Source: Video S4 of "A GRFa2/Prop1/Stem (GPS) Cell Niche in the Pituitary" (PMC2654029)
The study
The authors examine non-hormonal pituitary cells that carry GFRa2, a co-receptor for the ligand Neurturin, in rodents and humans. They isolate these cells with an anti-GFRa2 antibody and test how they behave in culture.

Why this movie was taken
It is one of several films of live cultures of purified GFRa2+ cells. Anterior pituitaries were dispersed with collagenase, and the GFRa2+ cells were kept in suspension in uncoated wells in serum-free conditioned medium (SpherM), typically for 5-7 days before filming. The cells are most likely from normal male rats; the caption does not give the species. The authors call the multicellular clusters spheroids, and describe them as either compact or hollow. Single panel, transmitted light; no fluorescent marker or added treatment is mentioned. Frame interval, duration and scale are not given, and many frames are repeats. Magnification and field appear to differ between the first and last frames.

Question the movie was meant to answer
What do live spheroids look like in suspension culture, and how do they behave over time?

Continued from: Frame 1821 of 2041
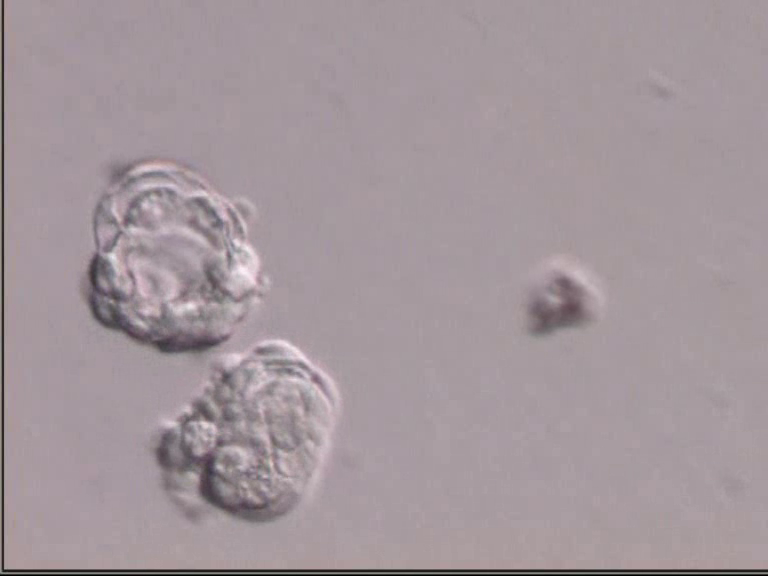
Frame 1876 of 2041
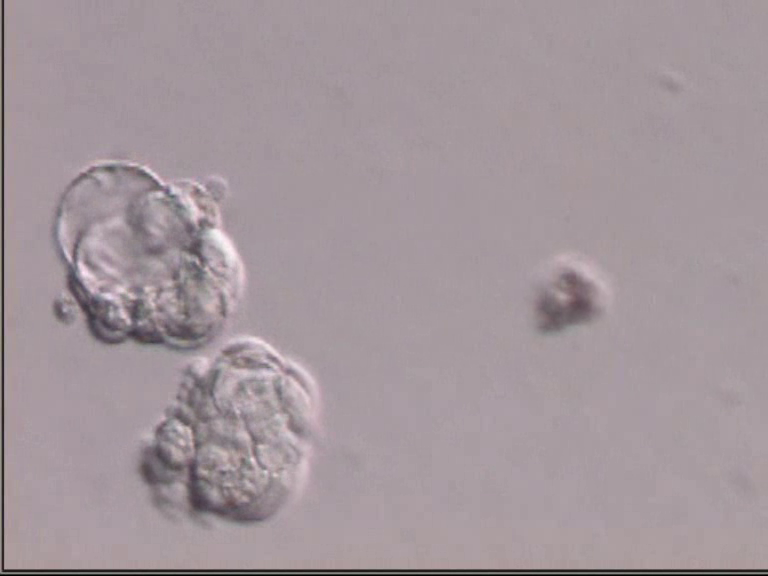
The hollow spheroid tumbles quickly early in the interval, then nearly pauses before a smaller late movement, so its rotation is still intermittent. It turns slightly in-plane in its earlier sense but mainly rolls out of plane, bringing the full thin-walled dome into profile over a cup of rounded cells and exposing a small attached body on its outer flank. The two dome contours I noted last time were therefore probably the dome wall and the cup's lip overlapping, rather than a divided cavity. The broad, unbroken dome again fits a sealed cyst, and small thickenings along its wall may be parts of stretched cells.

The compact spheroid turns only a little and rolls slightly, revealing different cell borders. The gap between the two narrows again without an evident lasting contact, so separation did not simply continue. Both shift the same way while the clump and dish debris stay fixed, so this is real travel rather than stage movement. Local flow or unseen cilia could drive this without adhesion.

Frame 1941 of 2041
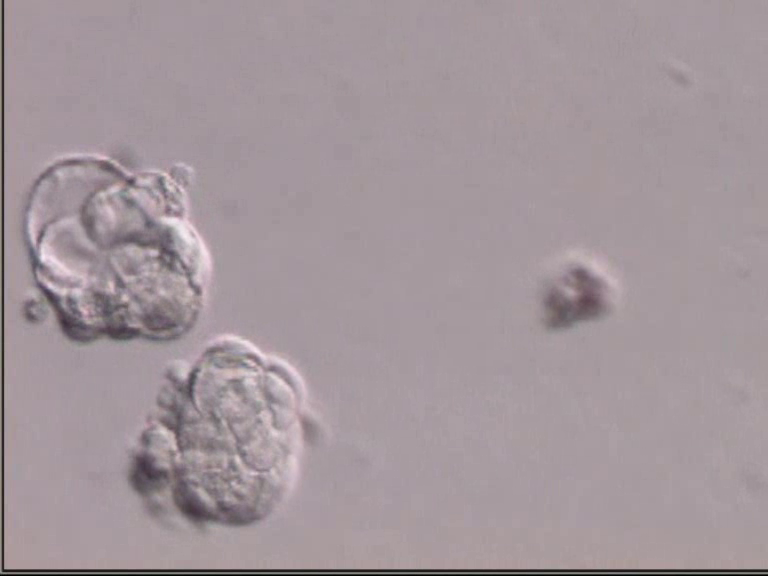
The hollow spheroid keeps rolling out of plane, now slowly and without the earlier lurches, while its in-plane orientation hardly changes. Its two small attached bodies hold nearly the same positions on the rim as the cells beneath the dome swing toward the dome's edge, so the roll axis probably runs roughly through both bodies. The dome narrows to a crescent with an unbroken wall, so viewpoint explains this better than fluid loss.

Sharper rounded outlines meeting at a cleft now appear beneath the dome. I was too quick to dismiss a divided cavity: these could be large bulging cells, the folded lip of the cup, or partitions between fluid spaces.

The compact spheroid rolls only slightly. As it moves off, it uncovers a stationary blurred body that it had hidden earlier, which lies beside its outer flank and is not part of it. Both spheroids drift the same way, the hollow one about twice as far, so the gap widens again and no lasting adhesion re-forms. The clump and debris stay fixed, so the stage is not moving; unseen cilia or local flow could drive the drift.

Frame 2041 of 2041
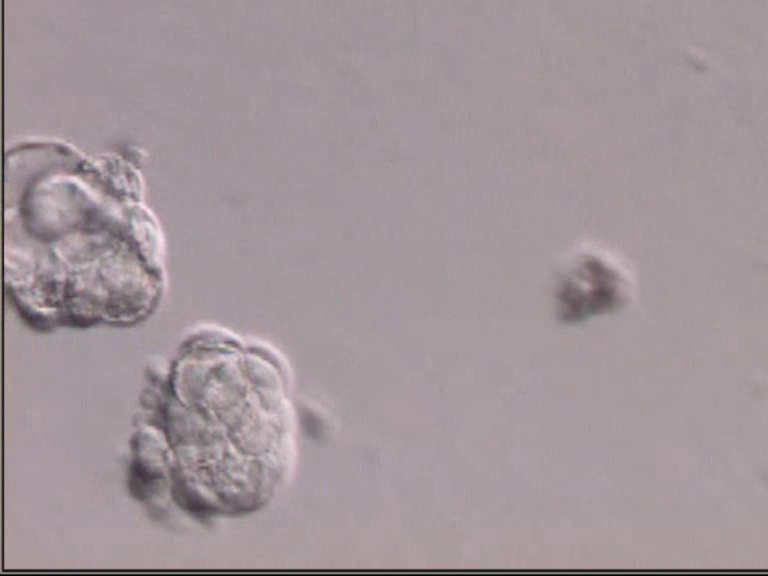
The hollow spheroid rolls slowly out of plane and drifts steadily away from its compact neighbour, moving about twice as far, so the gap widens with no strand between them. The clump and the debris on the dish stay fixed, which rules out stage movement; surface cilia or local flow remain the candidate drives, neither seen directly. The compact spheroid keeps nearly the same orientation and cell borders.

As the cyst rolls, one outline beneath its dome becomes a rounder, smooth-edged body, still joined to the wall by a ridge of cells. Because it stays coherent through the roll, a swollen cell or smaller fluid space now seems likelier than a mere folded lip. Part of the dome has left the field, but what remains is smooth and unbroken.

Across the film, both spheroids stay intact while moving and touching, without fusing; their apparent enlargement is a gradual magnification of the image, not growth. Cohesion within each clearly exceeds adhesion between them.

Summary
GFRa2+ pituitary cells, given little to attach to, stay together as two multicellular spheroids, probably through cadherin-based adhesion. One is compact; the other is a cup of cells capped by a thin, taut dome, probably a sealed, fluid-filled cyst. From frame 1 to about 1016 they stay in contact and turn together through nearly half a circle; at first the hollow one sweeps around a pivot inside its slower-travelling partner. By 1221 the hollow spheroid rolls over its partner, and by 1366 it spins mostly alone. The compact spheroid briefly turns the opposite way by 1441, then hardly turns. The hollow one continues intermittently, rolling out of plane, until the two separate by 1821, and the gap is wider by 2041. Debris on the dish stays fixed throughout once a gradual 1.5-fold magnification is allowed for. A loose clump is pushed outward as the hollow spheroid passes (about 870-957), moving on after a gap opens, then creeps back and rests. This points to local forcing of the fluid, perhaps by surface cilia, though none are resolved. Both spheroids stay intact without fusing or clearly growing.

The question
The movie answers partly. It clearly shows both architectures: packed rounded cells in the compact spheroid (frames 1 and 2041), and in the hollow one a thin-walled dome (926) and cells ringing a clear interior (1776). It also shows that spheroids rotate, tumble and travel across the dish, touch without fusing (1-1776), then part (1821-2041). The cavity neither visibly collapses nor steadily inflates; its changing outline mostly follows viewing angle. The movie does not show how spheroids form, whether compact ones become hollow, or what drives motion. With two spheroids, no time scale, many repeated frames and abrupt jumps such as just before 1777, rates and typical behaviour cannot be judged.

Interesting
1. The hollow spheroid spins independently (1221-1776) while the compact one turns little or briefly the other way. In another film of the study, a similar hollow spheroid tumbles away from a compact neighbour that stays almost in place among fixed debris, so the drive probably belongs to the hollow one. Other films of these cultures are captioned as showing beating cilia, and airway spheroids with outward-facing cilia rotate and travel (PMC11888266). Confidence is fairly high for local drive, moderate for cilia. High-speed imaging, tracer beads, acetylated-tubulin staining and a dynein inhibitor would test it, with fixed spheroids as a flow control.

2. The cyst combines a thick cup with a thin dome that survives tumbling. Its cells may transport fluid inward, with the dome a weaker, stretched region; confidence is moderate. If cilia face outward, the apical surface may too, so transport would run apical to basal. ZO-1 and polarity staining, dye exclusion and transport inhibitors would test this; sectioning or confocal imaging would identify the rounded body beneath the dome (2041).

3. Long contact produces no fusion, and separation leaves no visible strand (1821). Outer surfaces may lack exposed adhesion molecules; E-cadherin is present in the pituitary stem-cell niche (PMC4730319), but its place on these spheroids is unknown. Confidence is high for weak contact, low for its cause. E-cadherin staining and pairing intact or calcium-depleted spheroids would test it.

